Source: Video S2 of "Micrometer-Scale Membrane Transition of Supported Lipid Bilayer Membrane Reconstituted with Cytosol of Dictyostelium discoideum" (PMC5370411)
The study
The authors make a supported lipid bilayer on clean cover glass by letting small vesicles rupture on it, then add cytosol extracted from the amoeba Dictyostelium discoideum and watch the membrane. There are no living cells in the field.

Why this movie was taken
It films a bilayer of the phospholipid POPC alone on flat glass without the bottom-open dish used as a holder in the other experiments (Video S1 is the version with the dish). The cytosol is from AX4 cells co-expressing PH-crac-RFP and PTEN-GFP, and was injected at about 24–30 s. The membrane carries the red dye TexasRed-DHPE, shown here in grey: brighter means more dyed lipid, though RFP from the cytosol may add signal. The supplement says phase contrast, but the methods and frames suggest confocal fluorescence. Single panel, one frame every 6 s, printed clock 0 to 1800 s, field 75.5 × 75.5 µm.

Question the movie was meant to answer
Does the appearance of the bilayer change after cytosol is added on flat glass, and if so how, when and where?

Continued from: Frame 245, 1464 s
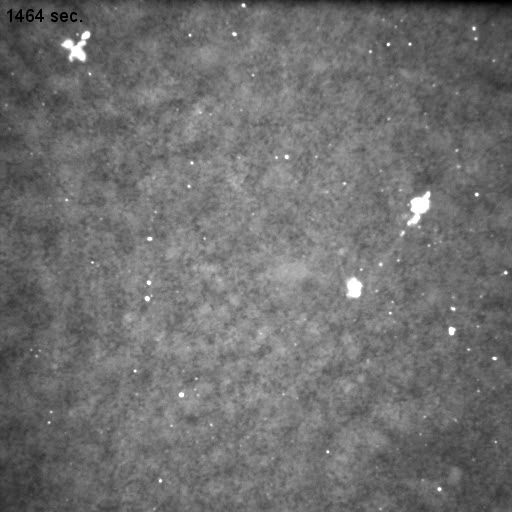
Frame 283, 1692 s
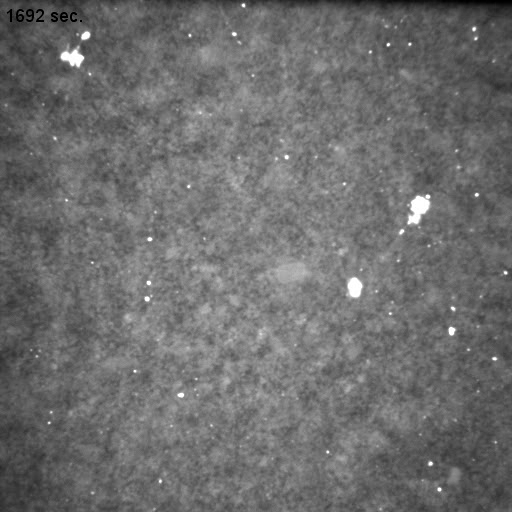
The lobed lipid bodies still make thin tubules. A bead stands about 5 µm from the looser cluster by 1488 s, and by 1518 s a faint thread about 10 µm long runs from the cluster through it. The thread is sharp and straight with two beads at 1614 s, then fades by 1650 s. At 1692 s the thread itself is not visible, but beads still lie near its line, so it has more likely swung out of focus than retracted. The largest body's beaded line stays straight from 1500 s onward but is fainter at the end, making a real tubule likelier than a chance row. Both threads point roughly the same way, which favours residual flow pulling lipid out.

The joined cross breaks between 1656 and 1692 s: most lobes bunch together and shift 1–2 µm toward the side where the thread ran, leaving one lobe fixed in place. Tension or drag probably overcame a weak link. The companion becomes a smoother oval.

The sheet still has no resolved holes. Its fixed fine grain strengthens a little further, and the oval patch about 5 µm wide becomes more distinct, possibly extra membrane on the sheet.

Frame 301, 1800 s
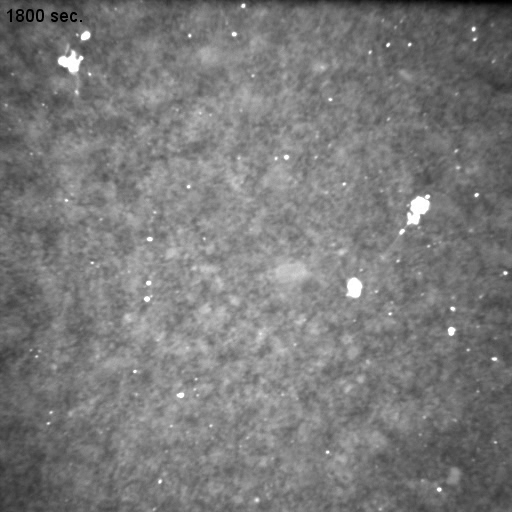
The lipid bodies keep their thin tubules to the end, and the looser cluster's strand proves lasting. It stands out again by 1710 s with one bead about 6 µm out and another near 12 µm, dims at 1746 s, and from 1758 s returns at a slightly different angle, bending visibly at 1782–1788 s. The outer bead is not seen at its old place by 1746 s, as expected if the thread swings or carries its beads with it. Most lobes creep another 0.5–1 µm away from the fixed one, toward the thread, consistent with steady drag or tension. The largest body's beaded line now shows a faint continuous thread, further supporting a tubule.

The sheet keeps its strong, fixed fine grain, and the oval patch ends about a fifth brighter than its surroundings; no hole has opened. The overall TexasRed signal still fluctuates with focus or exposure.

Over 30 minutes, lipid formed strands soon after injection, gathered into round bodies, then broke abruptly into lobes, while the sheet stayed free of resolved holes but turned grainy. Without a buffer-only injection here, cytosolic proteins and flow cannot be separated as causes.

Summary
A fluid POPC bilayer on glass can exchange lipid with membrane rising above it, and here lipid formed strands and then compact bodies. At 0 s the sheet looked nearly continuous and carried hundreds of attached vesicles or aggregates. After injection (about 24–30 s) most of these lost their places, hooks and rings appeared by 36 s and tangles by 42 s, probably flexible tubules partly anchored at the surface. By 204–318 s, fewer, longer and brighter strands had replaced most of them. Strands collapsed one by one: one probably into a 3 µm body at 210–228 s, others at their roots at 396–456 s, as membrane tension would favour once an anchor, stretching or protein support failed. Two round bodies broke into lobes together between 864 and 870 s. Thin threads stood from them at 924 s and from about 1284 s to the end.

The sheet's TexasRed signal fell and recovered repeatedly as small pinned particles blurred and sharpened with it, so changing focus over a largely surviving bilayer is likely. The coarse mottling proves nothing about lipid: much the same pattern lies over a different bilayer in Video S1. A fine grain fixed in place did strengthen after about 900 s. RFP haze could add signal, and fluidity is untested.

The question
Largely answered for appearance. Without the bottom-open dish, no strands are visible at 0–24 s, the first appear at 36–42 s, and long ones stand at 204–318 s. Compact bodies form from 228 s, mainly at 396–486 s, and turn lobed at 864–870 s. These changes arise at scattered sites on or above the sheet. No hole is resolved up to 1800 s. In Video S1, with the dish, branched dark holes open from about 432 s and cover roughly 5% of the sheet by 564 s.

The cause is not answered. There is no buffer-only injection, flow and focus changed together, and dyed lipid and RFP cannot be separated. One film of each kind cannot prove that the dish makes the difference, and S1 stays focused on its sheet, so strands above it could be missed. In earlier work from a Tokyo group, POPC membrane on glass remained unaltered by similar cytosol, while patches of Dictyostelium lipid buckled (PMC4429478); tubules here are therefore not a foregone result.

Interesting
1. Attached particles turn over almost completely. About 15% of the brightest have a counterpart at 54 s, and by 780 s no more than chance predicts; distinct spots fall from about 860 at 24 s to 155. Cytosol or flow may release vesicles or feed their lipid into strands. The loss is clear; the cause is a guess. Count particles at locked focus after cytosol, heat-treated cytosol or buffer, with matched flow.

2. Two bodies about 55 µm apart turn lobed within one 6 s step. A body in Video S1 does the same at 354–360 s, about 70 s before holes appear there. A shared trigger, such as osmotic shrinkage, lipase activity or light damage, could explain it. The change is clear; the cause is a guess. Seal the chamber, vary osmolarity, add lipase inhibitors, or image only before and after.

3. After break-up the sheet turns grainy in both films, with specks fixed in place, but only S1 opens resolved holes. Here the grain is about three times stronger at 1746 s than at 840 s, and an oval patch about 5 µm wide ends a fifth brighter than its surroundings. The grain could be sub-resolution holes or bound protein, and the patch extra membrane. Image TexasRed and RFP with spectral separation, measure height by atomic force microscopy, and test mobility by photobleaching recovery.

